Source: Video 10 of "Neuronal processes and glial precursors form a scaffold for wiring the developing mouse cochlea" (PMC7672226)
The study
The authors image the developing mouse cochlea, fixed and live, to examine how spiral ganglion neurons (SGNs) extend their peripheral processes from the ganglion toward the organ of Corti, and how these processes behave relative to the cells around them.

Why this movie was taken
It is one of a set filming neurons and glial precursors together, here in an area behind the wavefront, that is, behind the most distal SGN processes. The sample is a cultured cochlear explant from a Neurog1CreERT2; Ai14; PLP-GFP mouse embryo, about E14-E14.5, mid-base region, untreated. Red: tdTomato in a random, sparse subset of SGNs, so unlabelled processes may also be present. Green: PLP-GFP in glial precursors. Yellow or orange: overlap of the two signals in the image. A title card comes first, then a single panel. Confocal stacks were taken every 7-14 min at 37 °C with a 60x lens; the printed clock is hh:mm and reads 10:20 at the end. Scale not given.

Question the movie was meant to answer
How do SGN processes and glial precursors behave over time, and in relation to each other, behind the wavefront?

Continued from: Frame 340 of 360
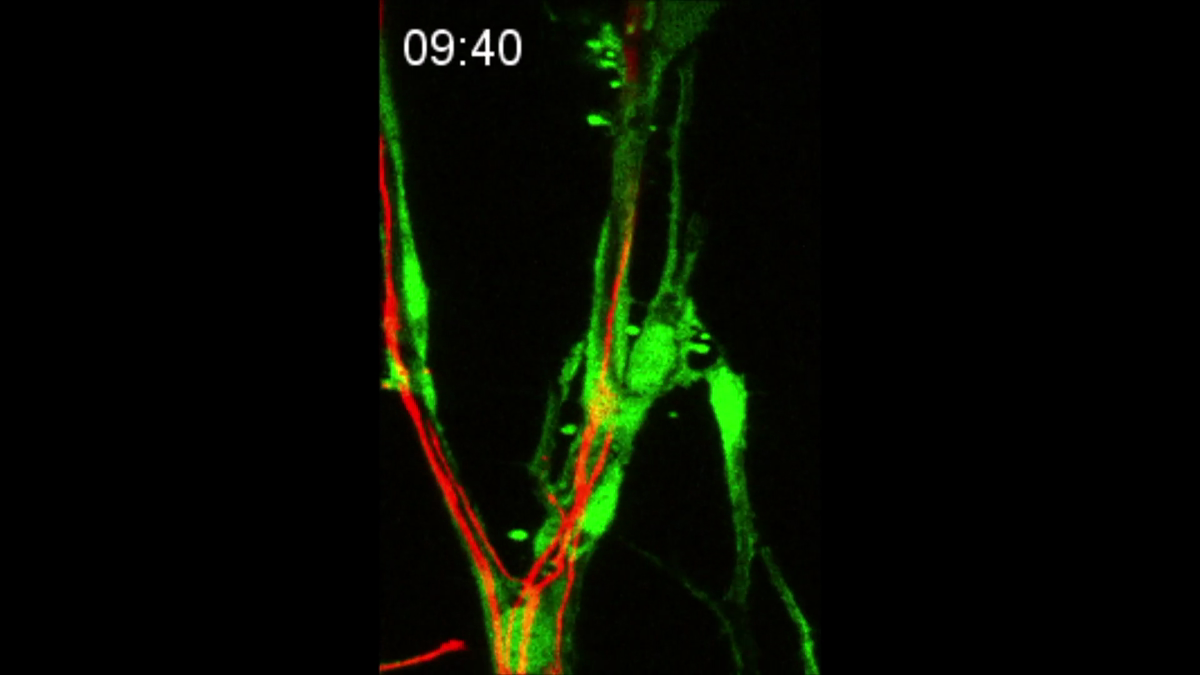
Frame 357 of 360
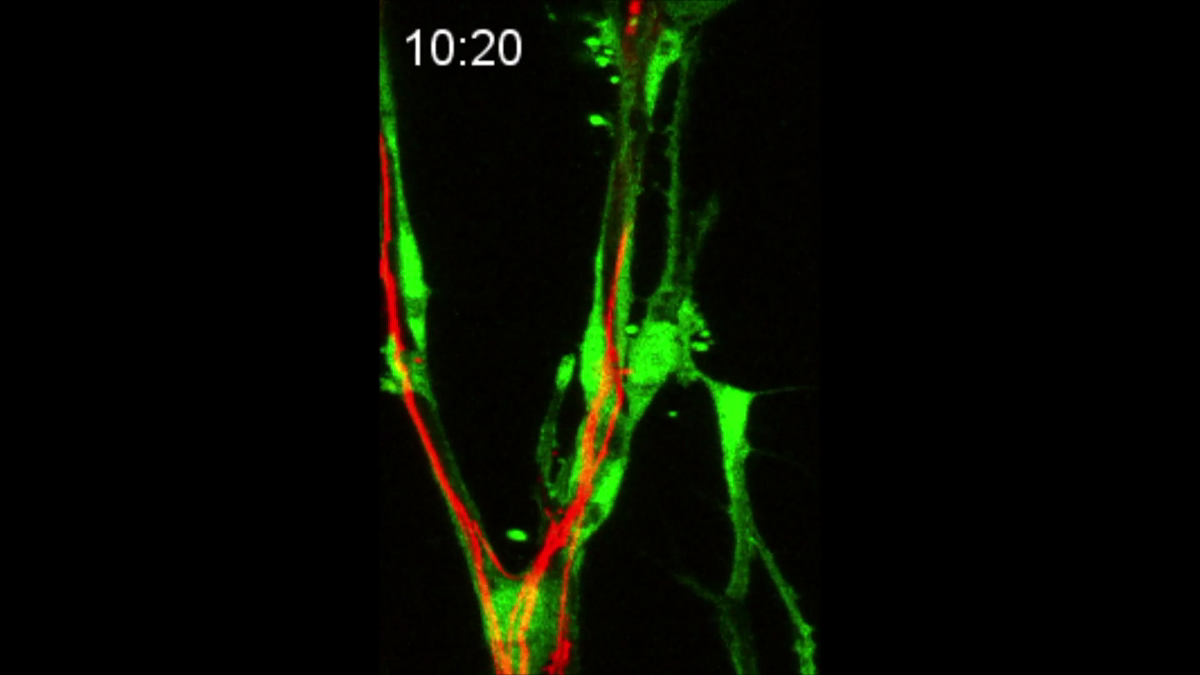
Processes keep testing and abandoning routes while the glial tract persists. The tip without visible PLP-GFP near the trunk shortens from 09:50 and is gone by 10:10, so its glia-free advance did not last, although a focal shift could contribute. On the left strand, the thickened follower keeps climbing beside the earlier neurite until at least 10:10. A separate thin neurite nearer the fork loses its distal end steadily over the same period while its neighbours stay intact. It is probably retracting, unless it is zippering onto the thicker neurite.

Centrally, the climbing growth cone merges with the bundle by 09:50 and can no longer be told apart from it. A fine branch onto the isolated glial process lengthens around 10:00, then fragments by 10:20, while a thick labelled growth front gathers on the bundle and another splayed tip enters from the trunk. Established neurites plus glia probably offer firmer adhesion than a lone glial process. The distal stretch of the central neurites stays dim, with labelled lengths still visible beyond it until 10:10, which fits a bend out of the imaged depth better than breakage.

The isolated glial precursor broadens distally, extends side filopodia and links to neighbouring glial membrane at both ends, joining a glial network rather than migrating.

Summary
Behind the wavefront, SGN processes and glial precursors build a shared tract: processes advance over existing neurites and glia, while glia migrate along established neurites and divide there. Glial strands are already present at the start. By 01:50 a neurite extending beyond obvious glia has shortened, leaving a very faint thread along its route. A follower climbs from the fork beside the first left process from 00:40, and between 02:00 and 03:20 growth cones climb the left and central strands. Glia divide at about 00:30-00:50, at 03:20-03:30 and probably at 05:30-06:00; neurites crossing the later two cells stay intact, and daughters of the 03:30 division spread both ways along the tract. From 03:30 to 08:40 the right-hand neurite fragments and disappears despite glial contact. A growth cone explores an isolated glial process from 06:00, joins the central bundle by 07:20, advances until 08:00, then withdraws to a stub by 09:30. A second growth cone from the trunk meanwhile climbs the same bundle, fastest after 09:20. Glia slide distally in loose chains, leaving neurites with little visible cover for more than an hour. By 10:20 central processes remain bundled, a splayed tip enters from the trunk, and glia still line the tract.

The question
The movie answers this partly. Behind the wavefront, both populations are mobile: most sustained SGN extension runs along tracts containing glia and neurites (03:20, 05:20, 09:40), and glia slide along neurites that remain in place (08:40). Processes also retract, switch substrate and pause, and one withdraws while another climbs the same bundle, so glial contact does not ensure growth. Excursions without visible PLP-GFP were brief, which suggests that glia or fellow neurites stabilise extension. The movie cannot separate these two substrates, because unlabelled neurites may lie inside every strand and overlap does not prove contact; even the seemingly isolated glial precursor moves along a faint thread. It is one field, with no glial removal and no comparison with the wavefront, so it shows association rather than dependence. In mice lacking Schwann cells, SGN processes still reach the organ of Corti but many overshoot it (PMC3981815), which fits glia improving targeting without being essential for outgrowth.

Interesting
Glial precursors divide on the tract while neurites stay intact (03:20-03:30, probably again at 06:00), and daughters can separate in opposite directions. Division may supply cover locally. I am confident of the first two divisions, less of the third and of their purpose. Blocking proliferation and measuring glial coverage and neurite stability would test it.

A process is pruned beside glia, and an isolated glial precursor thickens a process onto the stump (03:30-08:40). Glia might clear debris, as satellite glia clear apoptotic neurons in dorsal root ganglia (PMC6987110), or the neurite may simply degenerate. Fragmentation is clear; uptake is a guess. Lysosomal reporters with three-dimensional imaging, or blocking phagocytic receptors, could distinguish them.

Bulb-tipped glial protrusions appear beside the central strand by about 01:10 and others remain after the cell moves (05:20-10:20); a similar bulb near the fork stays from about 04:00 to the end. They could be retraction remnants, anchored to matrix or unlabelled cells, or resemble migrasomes, which form as swellings on retraction fibres (PMC9950420). I am confident they persist, but not of their identity. Electron microscopy and migrasome markers such as tetraspanin-4 would help, as would testing whether later growth cones respond to them.

